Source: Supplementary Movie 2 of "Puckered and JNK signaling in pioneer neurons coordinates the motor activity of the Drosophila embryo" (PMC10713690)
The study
The authors change JNK signalling in small sets of early (pioneer) neurons of the Drosophila embryo, and test what this does to the structure of the ventral nerve cord and to the embryo's muscle movements before hatching.

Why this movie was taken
It is part of the wild-type reference for embryonic movement. Live stage 17 embryos are filmed at their middle plane by confocal microscopy, with muscles marked by GFP protein traps at the Z-lines (probably G203 and ZCL2144 together, as in Movie 1). Five stacked panels, labelled Stage A (top) to Stage E (bottom), show successive periods of motor development; the colours (grey, blue, green, yellow, red) only code the stage. Anterior (A) is left, posterior (P) right; the two sides of the embryo run along the upper and lower edges. The methods give 200 ms per frame, in bouts repeated every 15 min; no clock is printed. Scale bar probably 50 µm, as in the related supplementary figure. Whether all panels show one embryo is not stated.

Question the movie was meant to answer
Which muscles and body regions move in each stage, and how do the movements compare between stages and between the two sides?

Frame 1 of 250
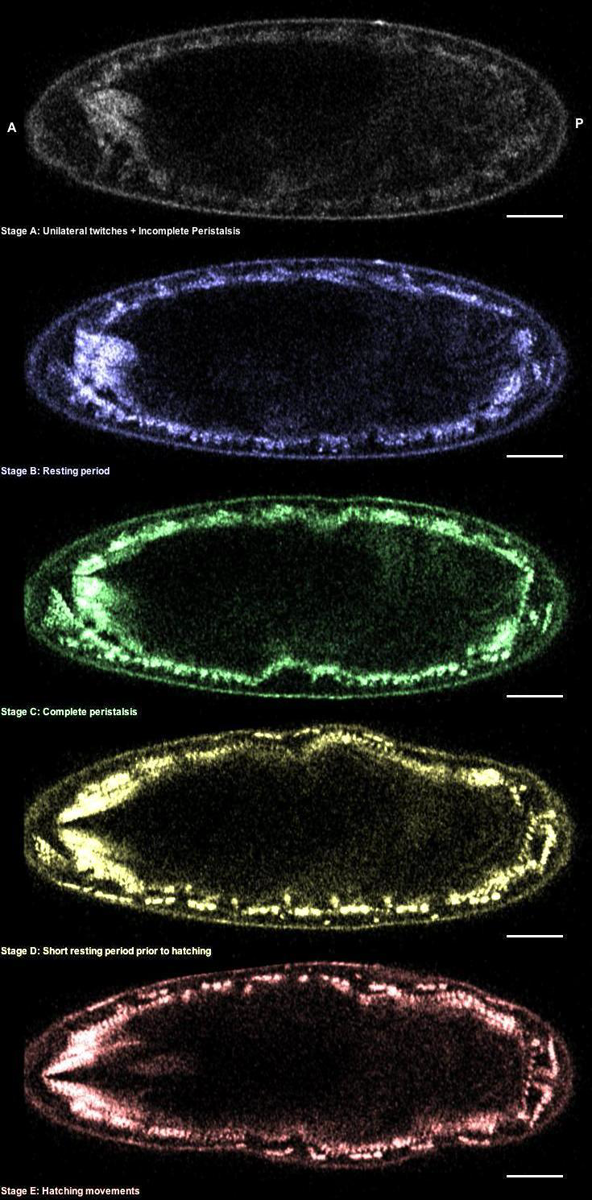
The body wall of a late Drosophila embryo is lined by segmentally repeated muscle fibres, about 30 per abdominal half-segment, anchored to the epidermis and driven by motor neurons in the ventral nerve cord. In other work, the first twitches arise in the muscles themselves. Neural circuits then take over, and segment-to-segment and left-right coordination matures into the peristaltic waves a larva crawls with. The movie provides the wild-type reference for that progression, against which embryos with altered JNK signalling in pioneer neurons can be judged.

The Z-line GFP traps outline the contractile tissue: a band of somatic muscle along each flank, a dense anterior mass that is probably the muscles of the pharynx and mouthparts, and a posterior group. The gut and yolk region between them is largely dark. In stage A the muscle signal is weak and diffuse, whereas by D and E it resolves into discrete blocks and fine striations, and the head muscles converge to a sharp anterior point. This fits sarcomere maturation, although brightness may be scaled differently between panels. The flanks are smooth in A and B but indented at mid-body in C to E, even in "resting" D. A single frame cannot tell active contraction from a standing fold.

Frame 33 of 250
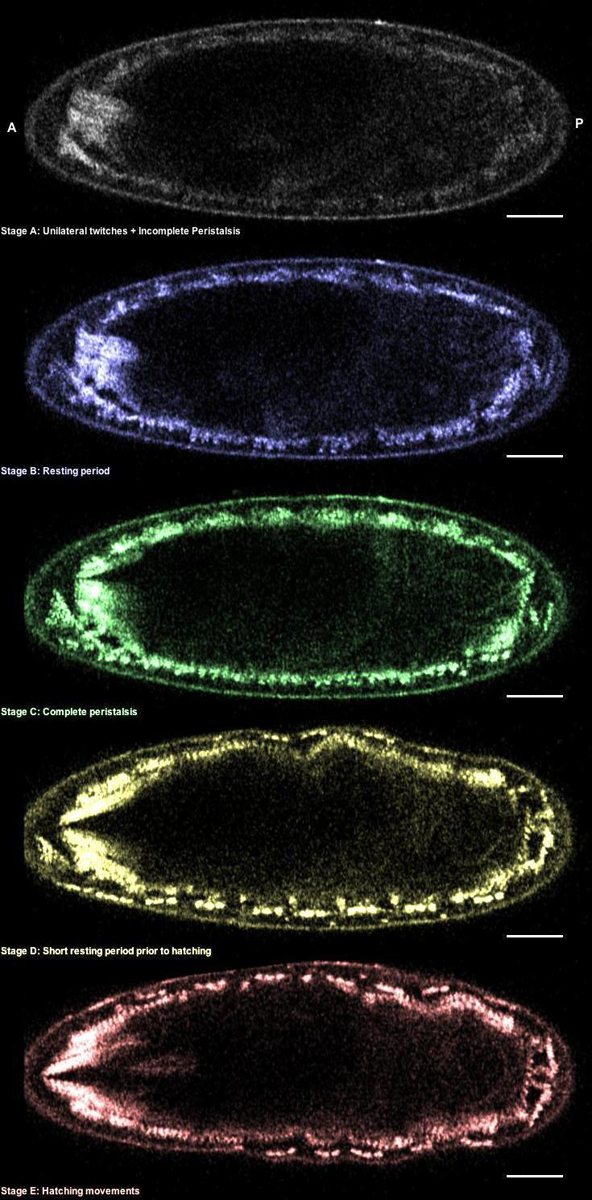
The stage C embryo finishes a contraction that involves both sides, then sends a weaker one forward, mainly along one flank. The paired mid-body indentations of the first frame are gone by frame 2 (0.2 s at 200 ms per frame). At frames 4-6 the head muscles bunch and the anterior wall caves in, and the head wedge is back by about frame 8. This order fits a forward wave reaching the head, with the two sides probably recruited together by nerve cord circuits. At frame 14 the lower flank dips about three-quarters of the way back. The dip moves headward by roughly 130 µm, reaches mid-body at frame 17 and is gone at frame 18, while the upper flank shows only a shallow dip at frame 15. This is probably an incomplete forward wave driven harder on one side, so left-right coupling still varies. After a small head twitch at frames 24-25, C goes quiet.

In stage A, the head muscles start skewed and drawn backward, then recoil within about 0.6 s; at frame 33 they begin to swing forward. B's head muscles barely move.

C's indentations were thus active contractions, whereas those in D and E largely persist, suggesting standing folds. E shows no hatching movement yet.

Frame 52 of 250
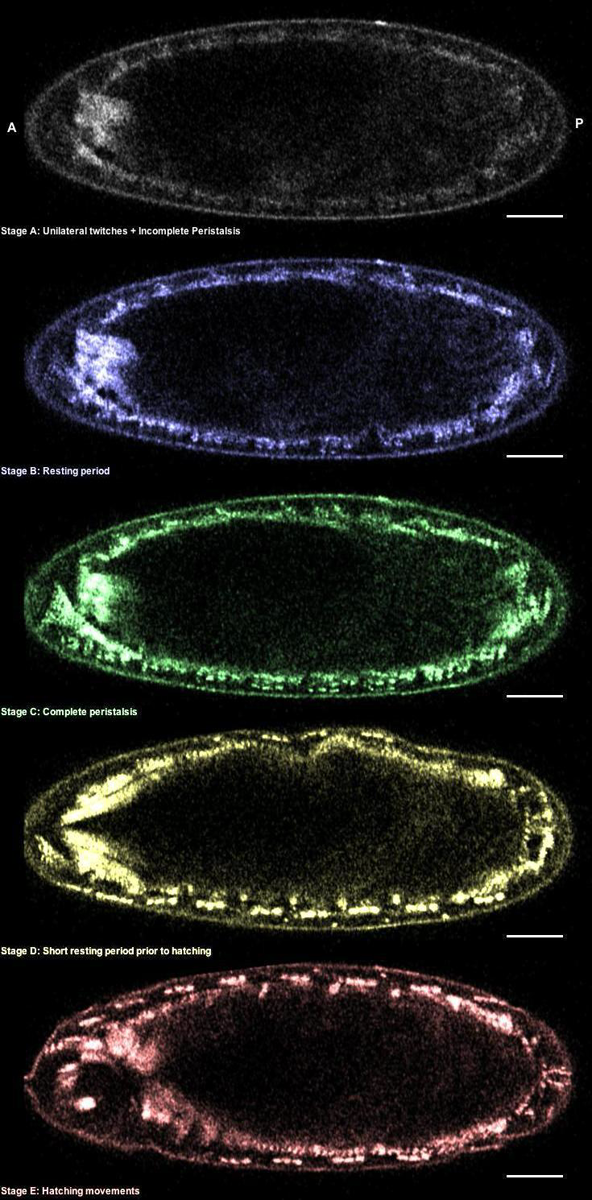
The stage E embryo has left its held posture and changed the arrangement of its whole body. Through frame 50 its head muscles converge on a sharp anterior tip and its flanks stay folded. At frame 51 the head starts to draw back, and by frame 52 the head muscle mass lies farther back, behind a rounded dark space containing bright spots, while the flank folds have largely smoothed out and the tail muscles have rearranged. This probably combines head retraction with rolling of the body, which would bring different mouthpart muscles into the plane. So E's folds were a held posture rather than permanent creases.

In C, the upper-flank muscle band thins and the posterior muscles spread between frames 50 and 51, all along the body at once. No contraction leads into it, so it is probably a quick roll about the long axis or a cut in that panel; the other panels run on without a break.

Head muscles also act alone in the younger stages. A's swing forward by about 10 µm from frame 33 to about frame 40 and then recover. B's jerk back by about 10 µm and toward one side at frame 40, recovering within about 0.4 s. Both are probably head turns, without a clear trunk twitch, so B's rest is not complete. D's fold persists.

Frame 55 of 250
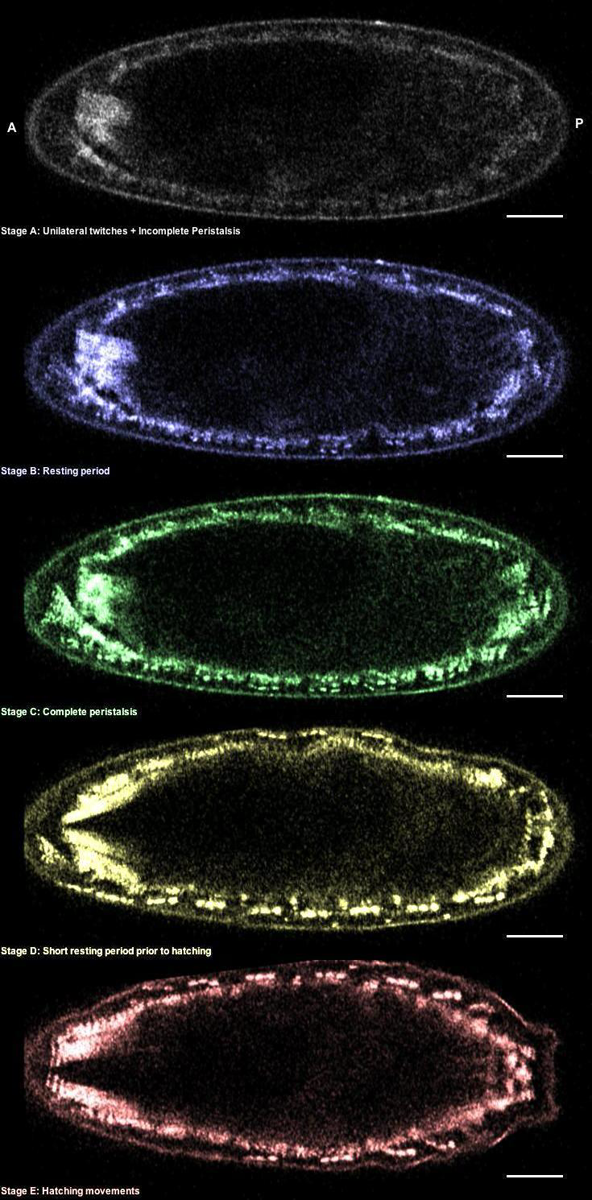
The stage E embryo now thrusts its head forward while its tail pulls in, driven by muscles on both sides. Over three frames (about 0.6 s at the stated rate), the retracted head muscles push through the rounded anterior space, paired small muscles appear ahead of them, and by frame 55 the main mass forms a striated wedge near the anterior tip. From frame 54 the tail wall buckles, and by frame 55 it is squared off, with the tail muscles bunched inside. The near-symmetric timing suggests that nerve cord circuits recruit left and right together. In crawling larvae, a forward wave begins with tail contraction that shifts the gut forward; something similar, helped by fluid pressure, may be pushing the head here.

This rapid return favours head retraction and protraction over body rolling as the main cause of the earlier rearrangement, though rolling may contribute.

D's upper-flank fold is shallower at frame 55, so the standing fold can relax. A, B and C show no clear contraction.

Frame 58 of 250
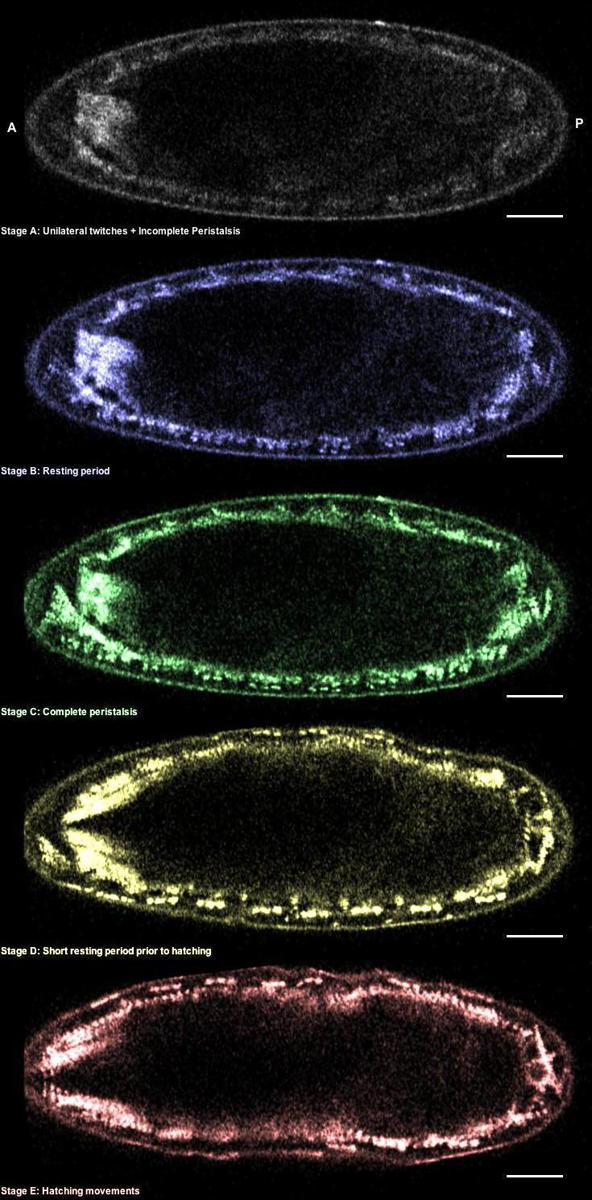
The stage E embryo sends a contraction forward from its tail, completing the sequence suggested at frame 55. The tail is still squared off and pulled in at frame 56. By frame 57 it has re-extended to a rounded end, and both flanks pinch inward in the posterior half. One frame later the paired pinch lies roughly 30-50 µm nearer the head, about a segment in 0.2 s at the stated rate, at a similar level on the two flanks. Tail release behind an advancing bilateral constriction is what forward peristalsis predicts: motor circuits in successive segments probably fire in turn, recruiting left and right together.

The head muscles stay pressed against the anterior tip, so the wave may be driving body fluid and gut into an already protracted head. The ring that appears in the tail is probably hindgut, carried into the plane by the movement.

D's sharp upper-flank crease opens over frames 55-57, leaving a broad undulation, without visible shortening of nearby muscles. A to C show no clear contraction.

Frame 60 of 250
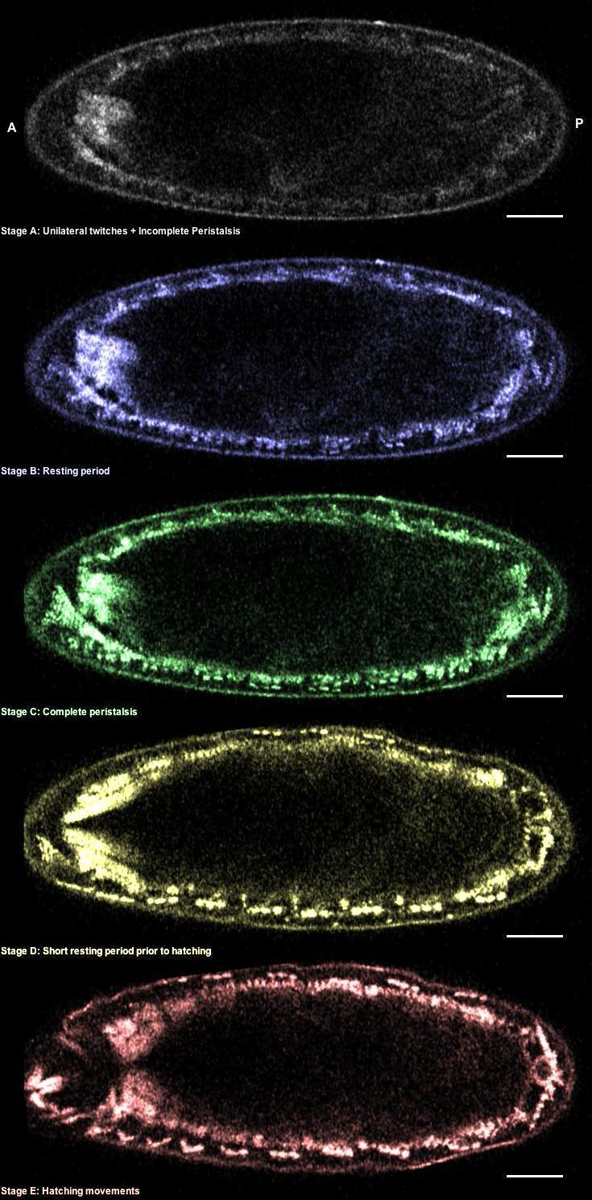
The stage E embryo's forward wave appears to have reached the head, which now recoils. By frame 59 the posterior pinches on both flanks have smoothed out, while the anterior body wall is narrowed and folded and the head muscle mass has pulled back on both sides. By frame 60 that mass sits about 50 µm behind its frame 58 position, and a rounded head lobe with a bright forked structure, probably mouth hooks or their muscles, lies ahead of it. The wave probably ends by recruiting thoracic and head retractor muscles, left and right together, although its passage through the anterior segments fell between frames.

This resembles the arrangement at frame 52, so head retraction, thrust and retraction take about 1.6 s, further evidence for a repeating motor cycle. Repeated thrusts could push the mouthparts against the eggshell, but no breach is visible and the head tip meets the panel edge.

In A, the faint tail muscles shift slightly, possibly the start of a twitch. B to D stay quiet.

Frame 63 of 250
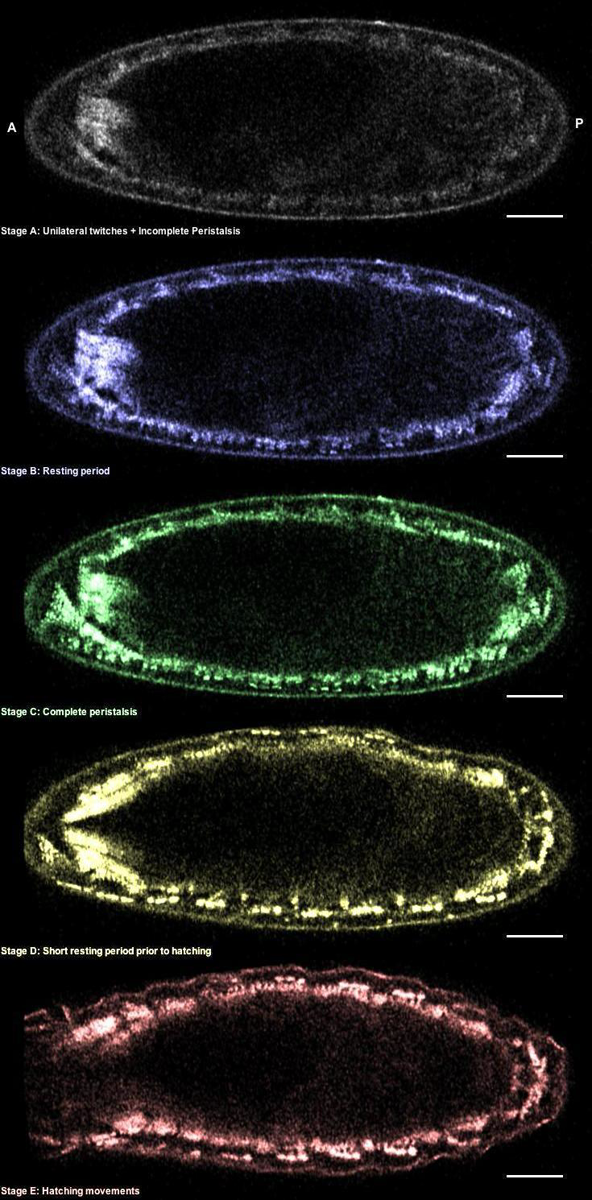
The stage E embryo is probably breaking out of its eggshell. After the recoil, its mouthparts move forward out of view within about 0.4 s, while the head muscle masses on both sides stretch into slanting bands and draw forward behind them. By frame 63 the trunk, roughly 100 µm wide, runs off the panel where the head had tapered, and the muscle bands no longer converge. The tail has moved forward only about 10 µm, so the whole animal sliding forward inside an intact shell cannot easily explain this. The exit hole itself lies outside the view.

The tail is crumpled and the flanks are finely pleated, as expected if longitudinal muscles are shortening many segments together. That bilateral squeeze probably raises body fluid pressure and pushes the head out through shell weakened by the mouth hooks, though no tearing is seen.

In A, the faint tail shift did not develop into a twitch. B to D stay quiet, so this thrust is specific to E.

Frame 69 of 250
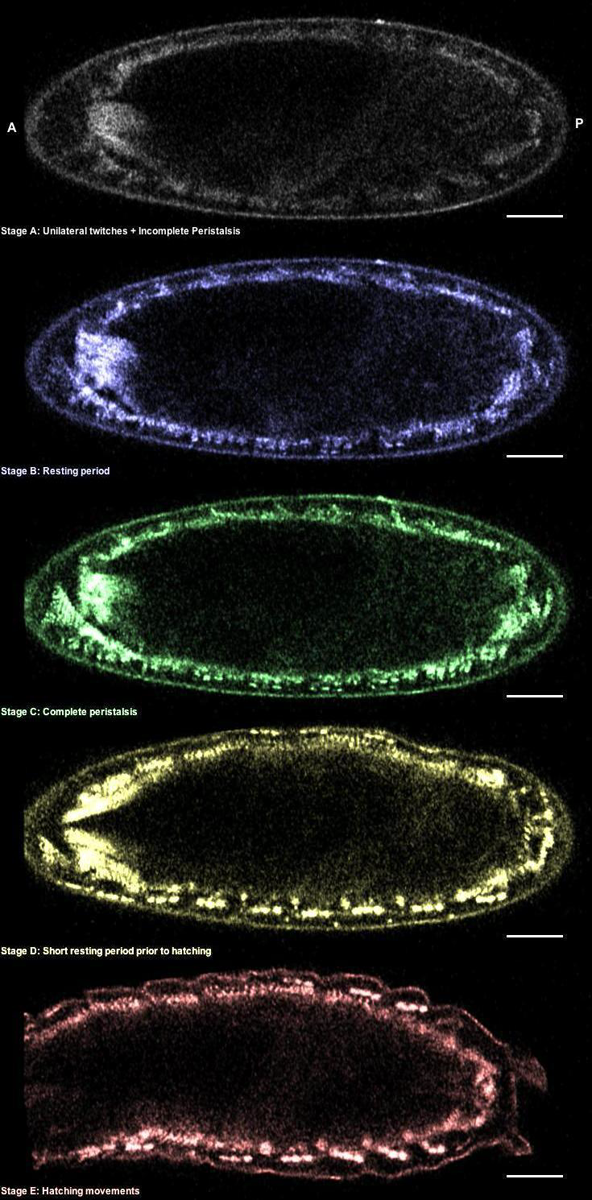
The stage E embryo fails to keep its first exit, then thrusts again, and this time its tail comes along. The frame 63 push reverses: by frames 65-66 the head lobe is back in view and the tail is rounded and re-extended. By frame 67 the head is forward again, and one frame later the tail has jumped roughly 40 µm forward, with a smaller advance after that. I therefore read frame 63 as one push in a repeating cycle, not the decisive escape.

Posterior segments bulge between their muscle attachments on both flanks, as expected if bilateral longitudinal muscles are shortening. Paired projections spring from the tail at frame 68 and flare by 69. They are probably posterior spiracles, previously pressed against the body and freed as the tail leaves the shell's end.

In A, tail muscles bunch on both flanks, more strongly on the lower, by frame 69, while the head muscles draw back about 10 µm. Both ends are active with no constriction seen between them, which could be an incomplete peristalsis or two local contractions. B to D remain quiet.

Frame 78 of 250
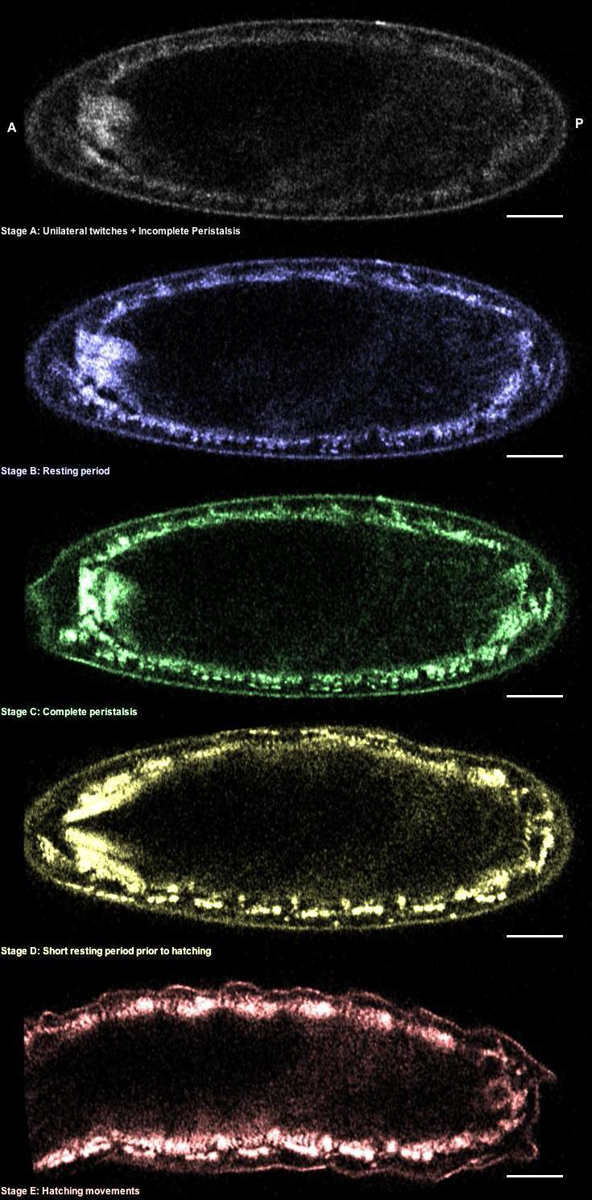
The stage E embryo again sends a contraction from tail to head. By frame 71 the tail has partly re-extended and a pinch crosses both flanks at mid-body; it then moves headward by about 65-70 µm per frame at nearly matched levels left and right, and leaves the view by frame 75. That symmetry fits nerve cord circuits recruiting both sides of each segment in turn. Afterwards the longitudinal muscles thicken into regularly spaced bright blocks under a scalloped wall and barely move through frame 78. This is probably sustained shortening of many segments, which may maintain pressure between thrusts and hold the ground gained: the tail still sits roughly 25-30 µm ahead of its position before the thrust, so escape has advanced but is not complete.

In C, the head contracts at frame 78: its forward wedge vanishes, the muscle mass compresses, and the wall indents on both sides, while the tail is unchanged. A head-first onset could start a backward wave or be a local contraction.

A's head muscles draw back farthest at frame 70, by about 13 µm, as the tail relaxes, then largely recover by frame 73. B and D stay quiet.

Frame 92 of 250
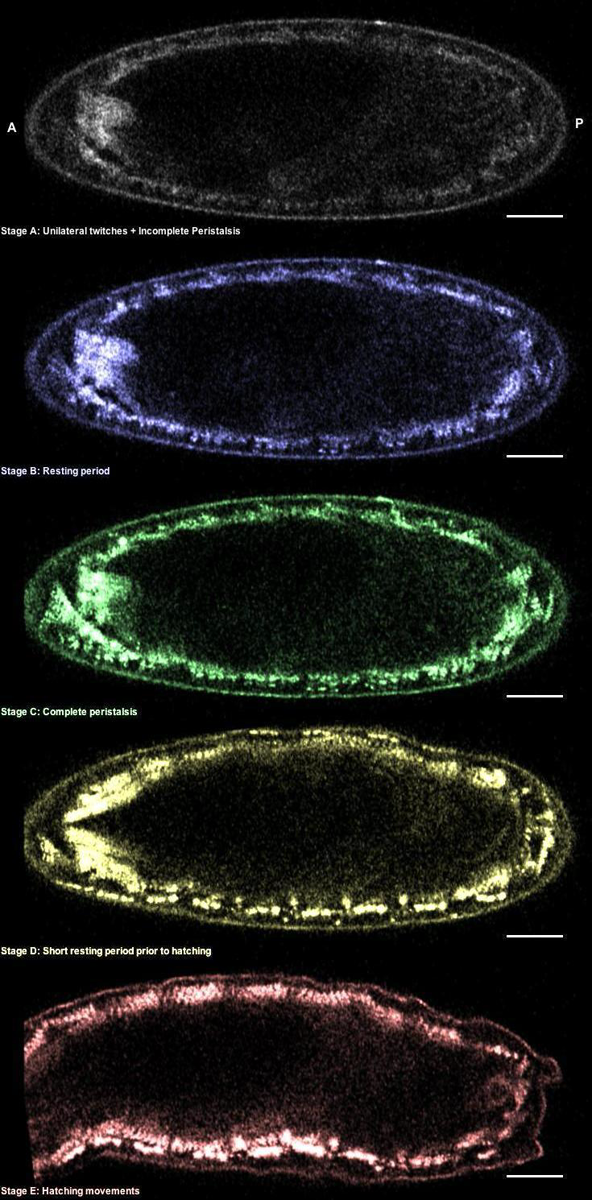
The stage E embryo is letting go of its sustained contraction, but not equally on both sides. The upper-flank muscles hold their short, thick form until about frame 82. Over the next 1 s or so they lengthen into longer, visibly striated bands, and the scalloped wall above them flattens. Sarcomeres are probably being stretched as motor drive falls. Many lower-flank muscles still form compact blocks at frame 92, so this hold ends less symmetrically than the waves ran, although a tilted body could exaggerate the difference. The tail slips back roughly 15 µm as the muscles lengthen, so the hold seems to have been what kept it forward.

In C, the head-first contraction spreads back along the body. The head wedge shoots forward at frame 79; at frames 80-83 the upper wall dips just behind the head, and at frame 82 the lower wall dips near mid-body. From frame 84 the upper wall near the tail is drawn in by about 4 µm and stays so. This order fits a weak backward wave, although the dips alternate between sides and the tail tip does not contract.

A's head muscles skew slightly at frame 80, then recover, and lower tail muscles twitch at frames 81-82. B and D remain nearly at rest.

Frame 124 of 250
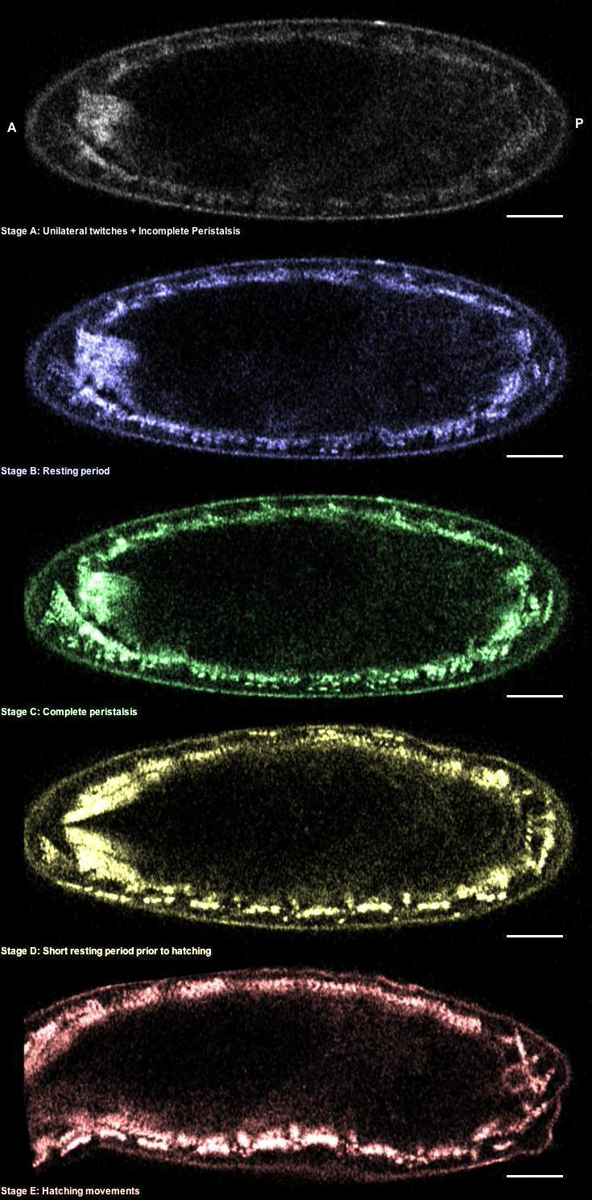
The stage E embryo keeps relaxing slowly, and its tail slides back instead of advancing. Over about 6 s, the upper-flank wall loses its scallops and its muscles become a thinner, more continuous striated band. The tail projection on that side folds down by frame 113, while the hindgut ring drifts back roughly 10 µm. By frame 124 nearly all the ground gained in the thrusts is lost. An oblique tail muscle appears as this region rearranges, either stretched by re-extension or brought into the plane by a slight turn. This gradual recoil, much slower than the waves, fits falling muscle tension and elastic return of the body wall. The lower-flank muscles still form compact blocks, so the side-to-side difference persists; continued drive or a tilted body could explain it.

In C, the shallow dip left in the upper posterior wall by the earlier head-first contraction holds through frame 95 and lets go at frame 96, just as the head muscles bunch briefly; they recover within about 0.6 s. Release of the tail end with a head twitch could be one coordinated event or a coincidence, as nothing travels along the trunk between them.

A shows only faint tail twitches near frames 94-98. B and D rest.

